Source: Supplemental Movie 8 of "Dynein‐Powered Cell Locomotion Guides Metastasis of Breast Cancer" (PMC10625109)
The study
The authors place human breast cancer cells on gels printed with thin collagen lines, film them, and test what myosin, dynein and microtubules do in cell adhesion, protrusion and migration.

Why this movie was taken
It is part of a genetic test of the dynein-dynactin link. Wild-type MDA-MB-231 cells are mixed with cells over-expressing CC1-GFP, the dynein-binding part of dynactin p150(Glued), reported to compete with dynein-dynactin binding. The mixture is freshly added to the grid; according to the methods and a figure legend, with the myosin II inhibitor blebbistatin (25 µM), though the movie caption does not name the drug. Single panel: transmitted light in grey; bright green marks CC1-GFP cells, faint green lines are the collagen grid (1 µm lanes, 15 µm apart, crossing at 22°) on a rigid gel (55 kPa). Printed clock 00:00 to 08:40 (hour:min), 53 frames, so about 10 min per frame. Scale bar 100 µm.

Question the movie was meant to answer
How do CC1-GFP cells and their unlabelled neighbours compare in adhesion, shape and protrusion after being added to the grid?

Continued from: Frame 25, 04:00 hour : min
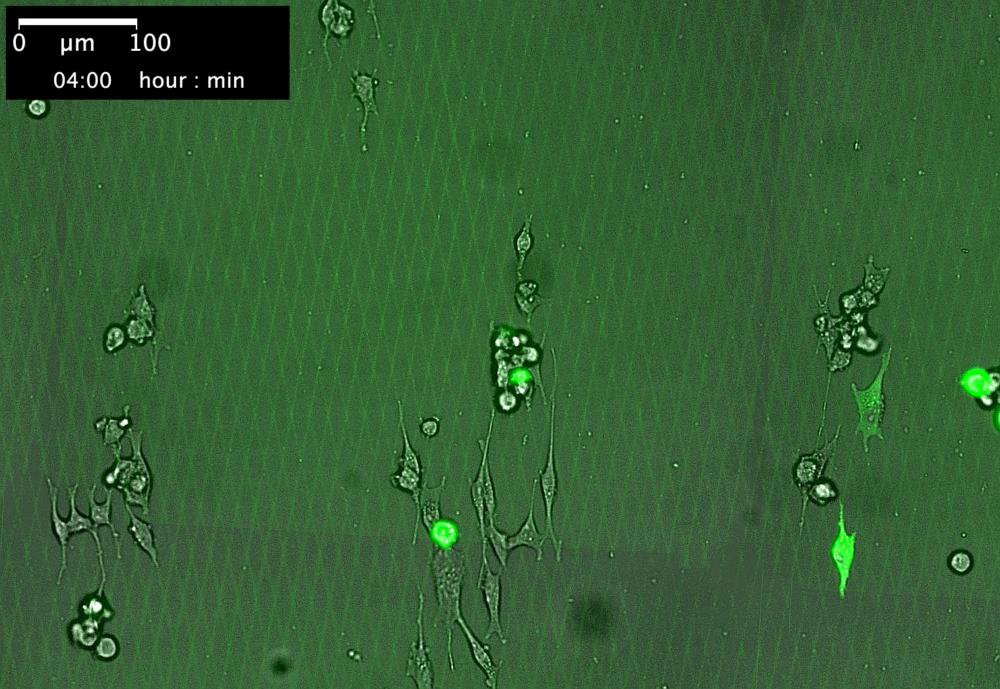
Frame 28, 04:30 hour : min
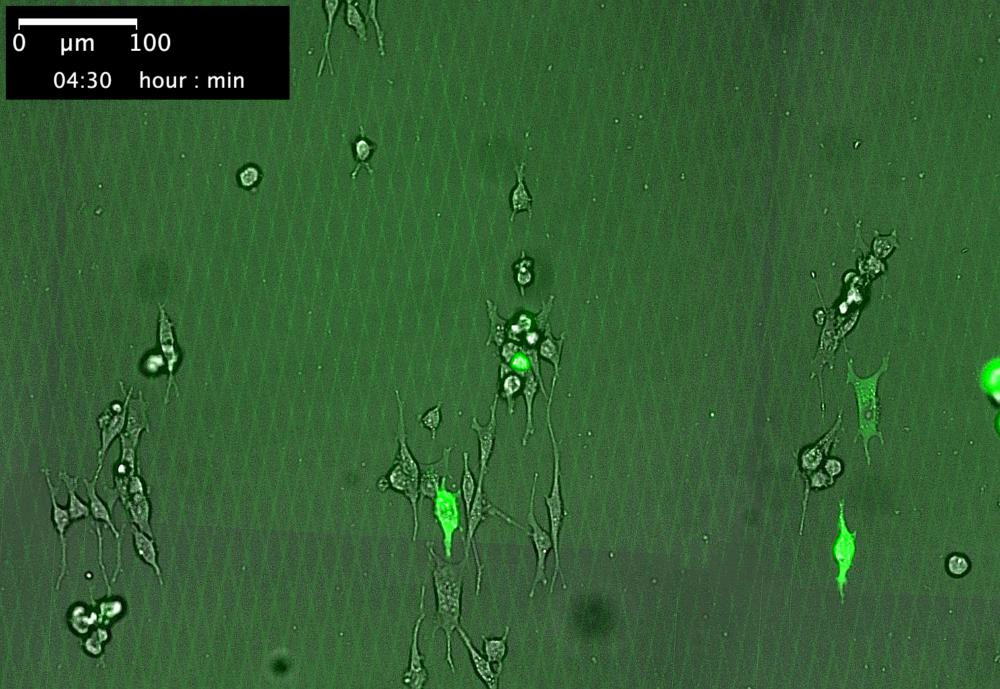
The last docked CC1-GFP cell has now spread, so its long delay did not come from an inability to spread without a full dynein-dynactin link. It put out points by 04:10, partly rounded up by 04:20, then stretched along the lanes into a spindle about 80 µm long. This fits my guess that neighbours had kept it off collagen, though slower spreading under CC1 remains possible. The upper-right CC1-GFP cell grew its side point into a second prong while keeping a tail; the other spindle barely changed. Just above that spindle, what had been one round wild-type cell now lies as two touching round bodies, clear by 04:20. This could be a division, which blebbistatin should hinder, or two overlapping cells coming apart.

Wild-type cells show the same reversibility. One near the top elongated to about 90 µm by 04:20, then collapsed to roughly 45 µm in 10 min, as a CC1-GFP cell did earlier, so such collapse is not specific to CC1. The topmost cell of the central chain rounded up while advancing about 25 µm, then re-extended points, probably after rear release. Central raft cells now send processes outward, turning a tether into adhesion; their GFP-positive companion stays compact.

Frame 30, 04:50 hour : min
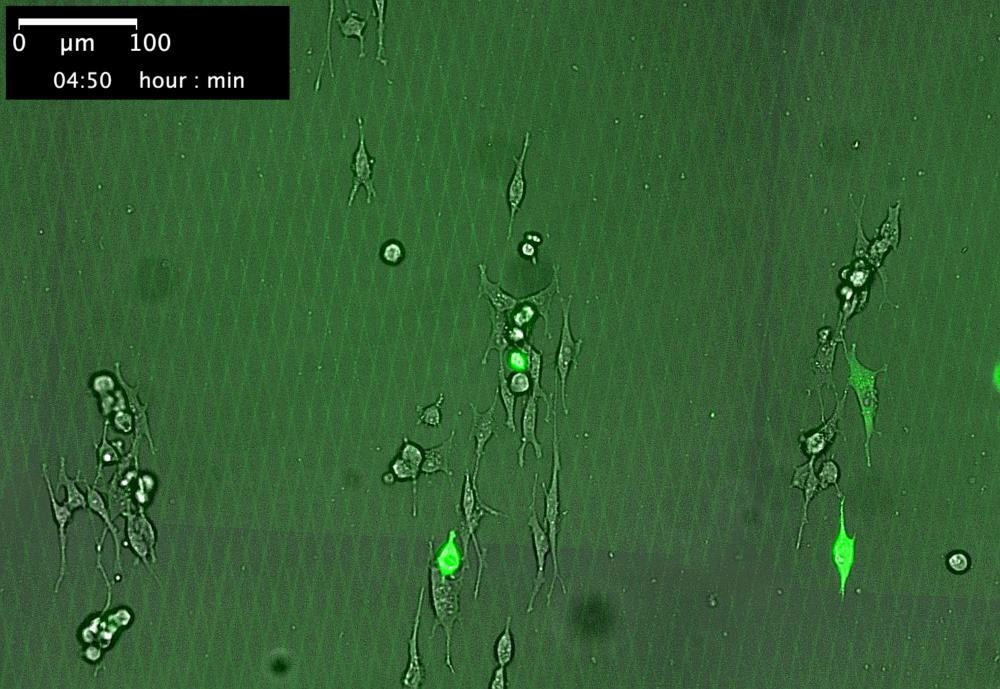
The last CC1-GFP cell to spread is now moving, so disturbed dynein-dynactin still permits a cycle of extension and rear release. It slimmed into a spindle by 04:40 with its lower tip reaching the wild-type cell below, then released its upper end. Its body moved about 40 µm in 20 min while the cell shortened to roughly 40 µm. Residual dynein, incomplete myosin inhibition or elastic recoil could have drawn the rear in. The upper-right CC1-GFP cell favours one prong again and spans about 100 µm, weakening the idea of short reach under CC1; the lower-right one barely changed length.

Wild-type cells behave just as unevenly. A spindle left of the moving cell, over 100 µm long until 04:40, lost its upper process within 10 min and its body rounded. The collapsed cell near the top re-extended to about 75 µm, and the one leading the central chain reached 90 µm. The upper-left spindle was lost among round cells that reached the lower-left cluster by 04:40. A spindle nearly 80 µm long lay beside them at 04:50, so it probably slid down with its passengers and took hold again.

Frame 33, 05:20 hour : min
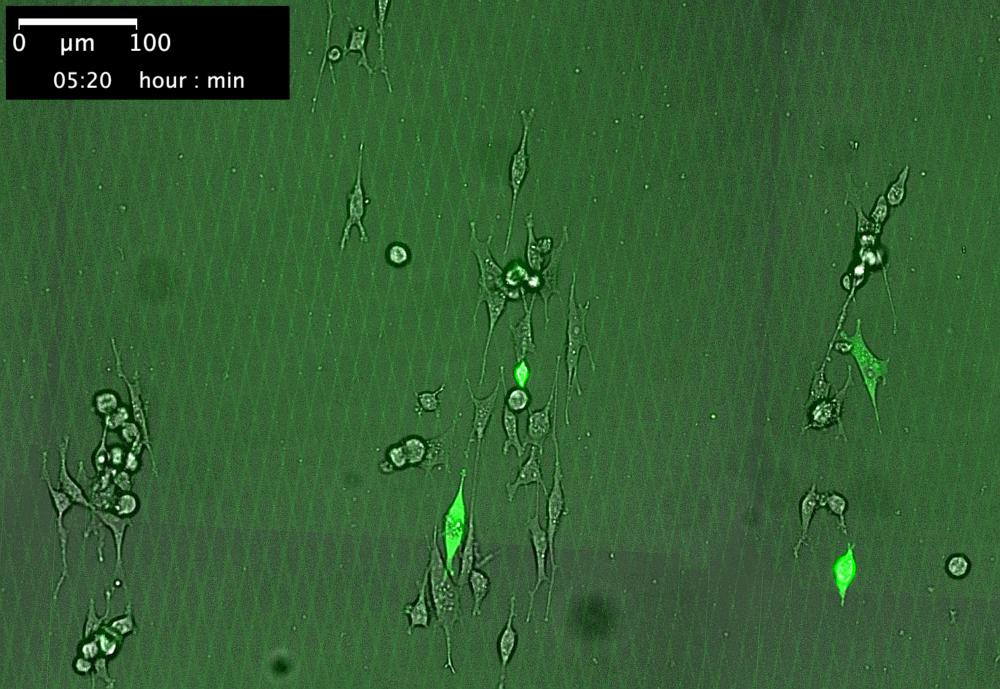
The CC1-GFP cells keep switching between detachment and renewed extension, so a disturbed dynein-dynactin link still permits reversal. The moving cell released the wild-type cell below, rounded with a short knobbly process by 05:00 and shifted back about 25 µm, then respread by 05:20 into a spindle roughly 90 µm long. Actin protrusion along a remaining hold probably restarted it. The lower-right CC1-GFP cell abruptly lost its upper process after 05:00, shortening to about 50 µm, while the upper-right one crept about 20 µm with little change in length. The compact GFP-positive raft cell became pointed, either beginning to attach or being stretched by neighbours.

Wild-type cells show more sustained movement: one beside the respreading cell carried its body roughly 70 µm down a lane, trailing a thin process, and the leading central cell reached about 120 µm. This could reflect intact dynein-dynactin transport or pull, but other wild-type cells remain round or reverse, so the contrast is tentative.

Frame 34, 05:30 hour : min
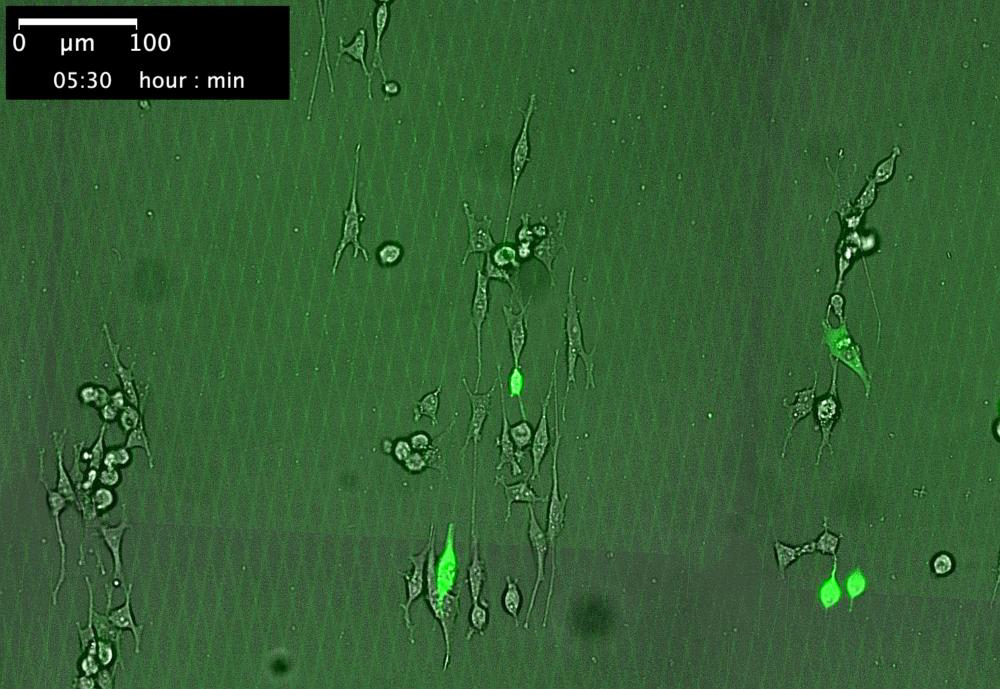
The lower-right CC1-GFP cell has rounded further while staying linked to a wild-type neighbour. It appears twice, about 23 µm apart, only because two image tiles that meet over it are out of register in this frame; there is one cell, and it has not divided. Allowing for that mismatch, its body has shifted only about 13 µm down. A thin process joins it to one cell of a bridged wild-type pair, which moved roughly 25 to 35 µm down toward it; the pair's left cell lost most of its lower process. The pair's hold on collagen was therefore weak too, and the links between cells probably carried some of the pull.

The other CC1-GFP cells still release and move: the recently respread one shifted about 35 µm down as its upper end was released, staying near 80 µm long. The upper-right one moved about 20 µm up, shortening from about 100 to 75 µm, mainly at its tail, and thickened. Residual dynein or recoil may drive this. Nearby wild-type cells also separated and regrew processes, so turnover is shared by both genotypes.

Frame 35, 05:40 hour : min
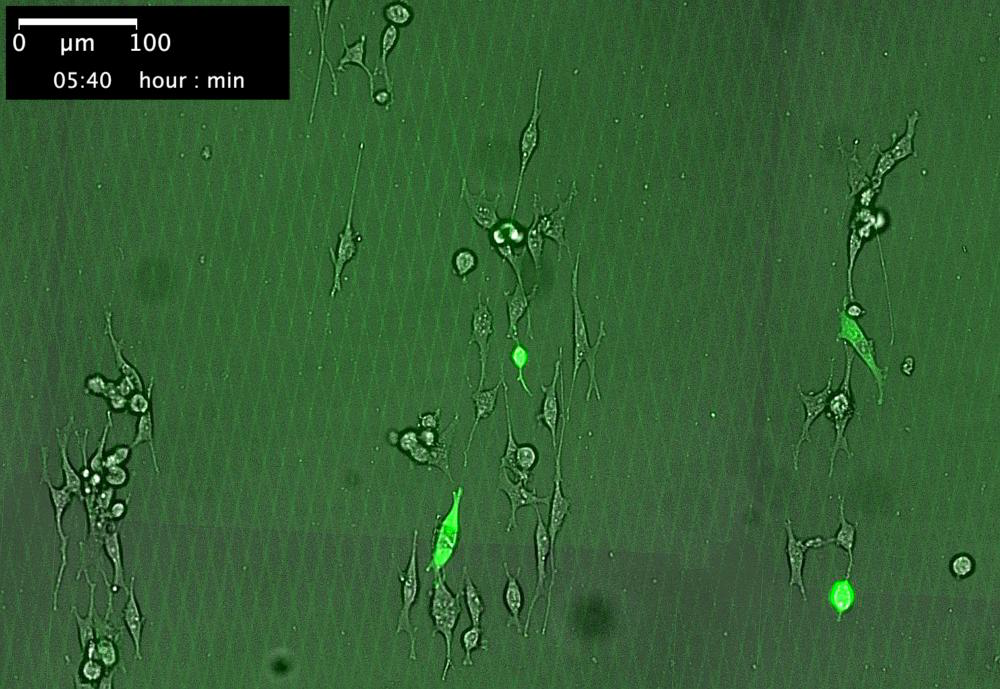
Tension stored in cell-to-cell links is being released, and cells of both genotypes spring apart. The compact CC1-GFP cell of the central chain lost its link to the round wild-type cell below. The two moved roughly 20 µm in opposite directions, leaving the CC1-GFP cell with a short free process. A wild-type thread nearby, almost 100 µm long, also gave way, leaving a short spindle below and a cell with its own tail above. Such separation suggests elastic recoil after contacts failed, which needs neither full myosin II nor an intact dynein-dynactin link.

The previously respread CC1-GFP cell reversed again, moving about 30 µm up and clear of the wild-type cell beneath it while keeping a polarised spindle, about 70 µm long. The upper-right one drew its tail out again and spans about 95 µm. At lower right the CC1-GFP cell is a single rounded body about 30 µm long, with only a small lower point and the thin link to the wild-type cell above. The left wild-type cell of the bridged pair re-extended to about 70 µm, so that pair is regaining its own hold.

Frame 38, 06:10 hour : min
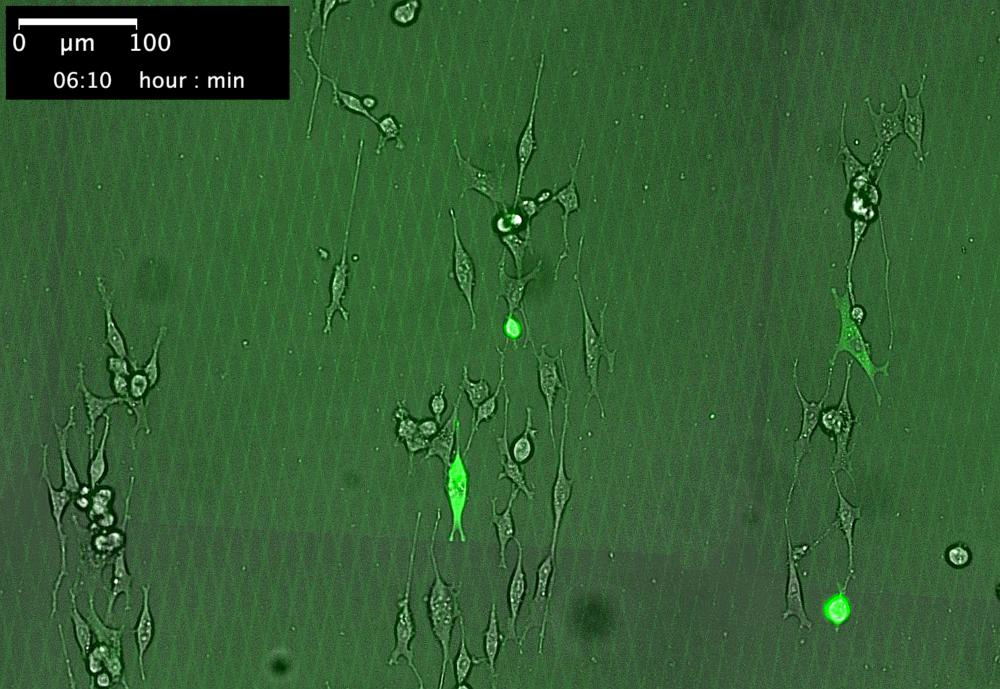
CC1-GFP cells can extend about as fast as wild-type cells, so a disturbed dynein-dynactin link does not by itself limit extension. The lower-central CC1-GFP cell released its lower end by 05:50, shortening from about 70 to 45 µm, then re-extended to roughly 100 µm by 06:10, ending in a thin upper process and a forked lower end. Its body moved about 40 µm upward, all before 06:00. Near the compact central CC1-GFP cell, a short, rounded wild-type cell became a roughly 90 µm spindle between 05:50 and 06:00. Actin protrusion along newly engaged lanes probably drives both.

The outcomes differ among CC1-GFP cells. The upper-right one broadened, with several points, to about 105 µm. The compact central one withdrew its free process, rounded and moved about 25 µm up against a wild-type cell, so its earlier pointed shape has not become lasting adhesion. The lower-right one stays round, either poorly attached or possibly entering mitosis. A fifth, dimmer CC1-GFP cell, which reached the lower-left cluster in a raft and was compact until about 05:20, has spread with processes up the lanes; its dimness may mean less CC1. Two of five being round could suggest weaker hold, but so few cells cannot establish it.

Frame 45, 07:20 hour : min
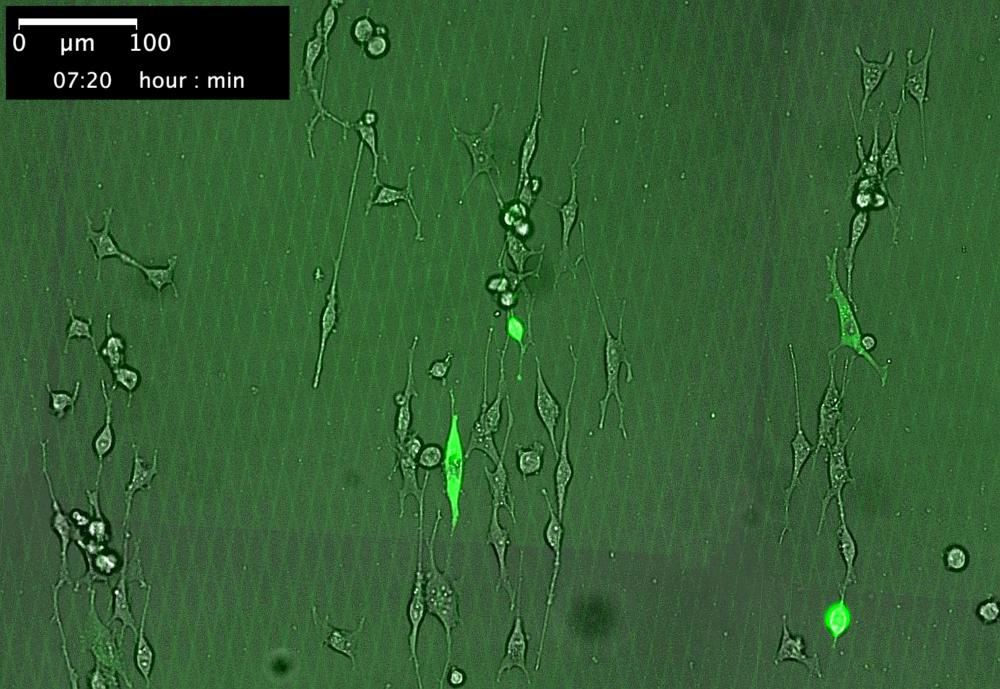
Firm holds now last longer: two well-spread CC1-GFP cells kept them for over an hour. The lower-central one lengthened to about 120 µm and drew its fork into one tip; the upper-right one extended its upper process, also reaching about 120 µm. The compact central CC1-GFP cell grew a tip from 06:20, roughly 35 µm by now, so it can engage collagen after all. The lower-right one has small points but stays compact; without dividing after 100 min, mitosis is less likely than weak adhesion. Near it, the thin bridge of the wild-type pair parted by 06:20 and the left cell recoiled into a compact body.

A wild-type spindle in the centre apparently rounded and let go by 06:30, then settled against the compact CC1-GFP cell. It stayed a single round cell from 06:40 to 07:00, and by 07:10 two smaller touching bodies replaced it, probably a division. In HeLa cells, 25 µM blebbistatin blocked cytokinesis (PMC4886532), so inhibition here may be incomplete.

The left-central wild-type cell advanced its lower tip about 50 µm while its long tail held, reaching just over 200 µm. This fits protrusion outrunning rear release under weak myosin II, and possibly intact dynein pull.

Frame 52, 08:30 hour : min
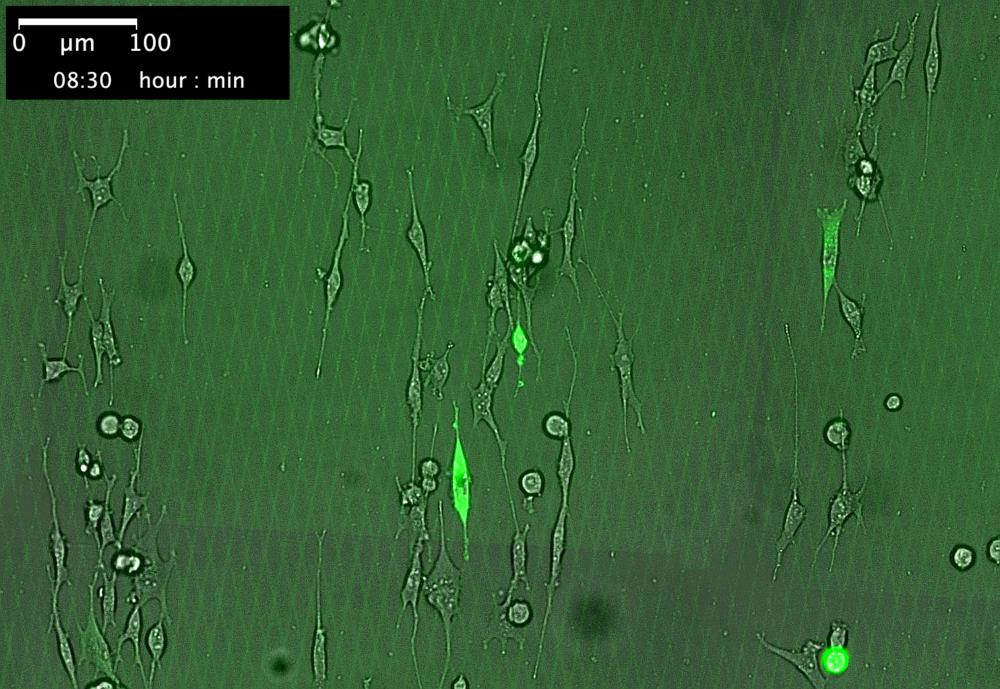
Cells of both genotypes still turn over their holds, so firm spreading has not become permanent adhesion. The upper-right CC1-GFP cell gave up its lower hold after 07:40 and shortened to about 80 µm by 08:00. It then stretched to about 110 µm with a broad, pointed upper front and tapering tail, its body now roughly 65 µm further up. A disturbed dynein-dynactin link therefore permits a polarised, migrating shape. The lower-central CC1-GFP cell lengthened to about 130 µm, while the compact one has a beaded tip, probably from partial retraction. The lower-right one stays round, and the dim one in the lower-left cluster stays spread.

Wild-type cells vary widely. A bridged pair at the left parted by 07:40, and one became a lane-aligned spindle about 130 µm long. Two spindles, one right of centre at 07:50 and one in the right-hand chain at 08:20, rounded within 10 min, detaching or entering mitosis. A neighbour of the latter moved its body about 60 µm down while its upper process held, reaching about 220 µm. This again fits protrusion outrunning rear release; intact dynein pull may explain the greater reach, but few CC1-GFP cells are available for comparison.

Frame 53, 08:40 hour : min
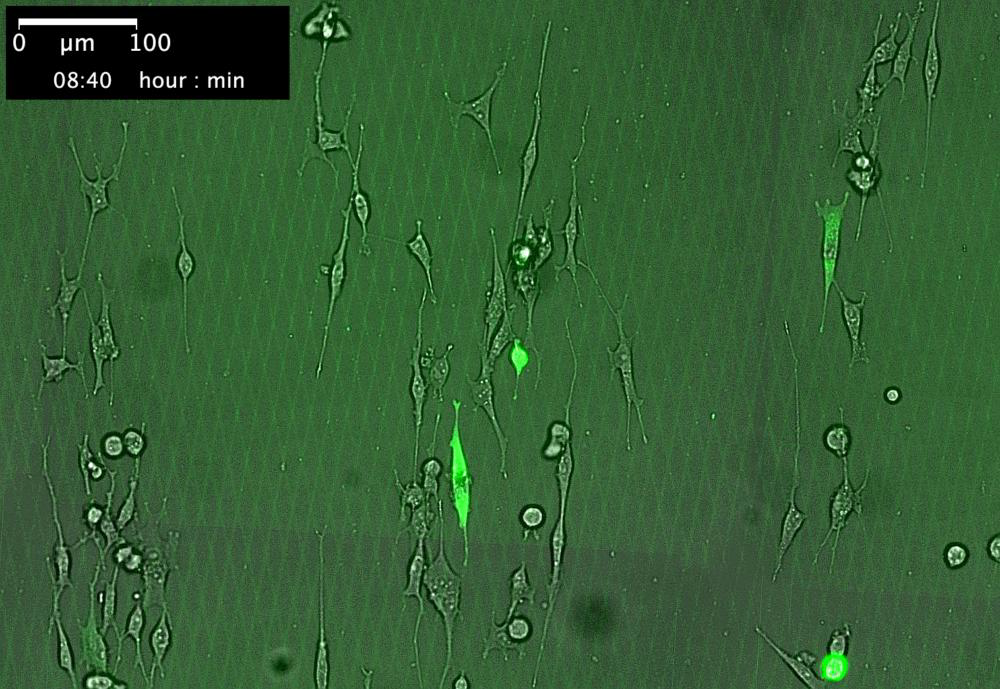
Contacts between cells are failing under stored tension, and the released ends recoil. In the centre, a wild-type cell's long lower process parted from the wild-type cell below. Its tip shrank back about 45 µm while the lower cell moved about 25 µm the other way, as in the earlier separations. Left of it, a wild-type spindle lost its upper process, shortening from about 110 to 65 µm.

The compact CC1-GFP cell moved about 15 µm toward its tip, which is now smooth, so the beading did not mark a lost hold. The upper-right CC1-GFP cell barely moved, keeping its broad front and tapering tail, and the lower-central one stayed near 135 µm. The wild-type cell that rounded at 07:50 against a spindle right of centre has stretched into two lobes after 40 min as a sphere, and no other cell arrived. This is most likely late division, which would mean that myosin inhibition is incomplete.

Five CC1-GFP cells remain: three spread, one compact with a tip and one round. Overall, CC1 cells attach, polarise and move; the longest reaches were wild-type, but there are too few CC1 cells to credit dynein.

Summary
Breast cancer cells settle onto thin collagen lanes, take hold through integrins and extend along them, driven probably by actin and supported by microtubules. Myosin II pull is presumably weak under blebbistatin; the long, thin wild-type processes resemble those in the authors' blebbistatin movie more than the shorter cells of their untreated one. The movie tests whether dynein, uncoupled from dynactin by CC1, is also needed.

Cells of both genotypes were compact at 00:00, and most were round and drifting by 00:10. Wild-type cells formed the first spindles between 00:30 and 00:50, and CC1-GFP cells began spreading between 01:40 and 02:00. Rafts of round cells lodged against attached cells; some broke free (02:40) and others stayed. From 04:00, wild-type cells formed long lane-aligned spindles. Both genotypes repeatedly lost holds, recoiled and re-extended, for example between 03:10 and 04:00. By 08:40 many wild-type cells were long and slender, the longest having reached about 220 µm. Two CC1-GFP cells were polarised, reaching about 135 µm at most; one stayed compact with a short tip, one was round, and a dim one was spread.

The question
The movie answers this partly. CC1-GFP cells attach, align with lanes, extend and move (02:00, 04:50, 08:30), so CC1 at these levels does not abolish adhesion or protrusion. They seem to do it less consistently: one stayed round until 04:10, one remained compact, and one was round from about 05:30 to the end. Their longest reach was shorter than the longest wild-type reach (08:30, 08:40). This could mean that dynein-dynactin strengthens adhesion and extension when myosin II is inhibited. However, few CC1-GFP cells are visible, they arrived at different times, some wild-type cells also stay round, and no GFP-only control or drug-free condition is shown. In the authors' companion movie of a mixture left on the grid for 48 h, CC1-GFP cells likewise range from round to elongated.

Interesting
1. Attached wild-type cells capture floating cells. Several CC1-GFP cells first docked on neighbours (01:00, 03:30), which could help or delay their contact with collagen. The docking is clear, its effect uncertain. Seed each genotype alone at low density and compare time to spreading.

2. Processes snap back when holds or contacts fail (03:20, 05:40, 08:40), in both genotypes. Tension therefore persists despite presumed myosin II inhibition, from residual myosin, dynein or membrane and cortical elasticity. I am fairly sure of the recoil, not its source. Cut processes by laser with and without dynein inhibition, alongside traction measurements.

3. Some wild-type cells seem to divide. One rounded by 06:30 and was two bodies at 07:10; another rounded at 07:50 and was two-lobed at 08:40; a third became a pair by 04:20 that stayed joined by a thin bridge until about 06:10. In HeLa cells, 25 µM blebbistatin blocked cytokinesis, and light at GFP-excitation wavelengths degrades the drug (PMC4886532), so inhibition may be incomplete or fading. I have moderate to high confidence in the two later divisions, less in the first or in the cause. Label chromatin, and repeat with a photostable analogue such as para-nitroblebbistatin.

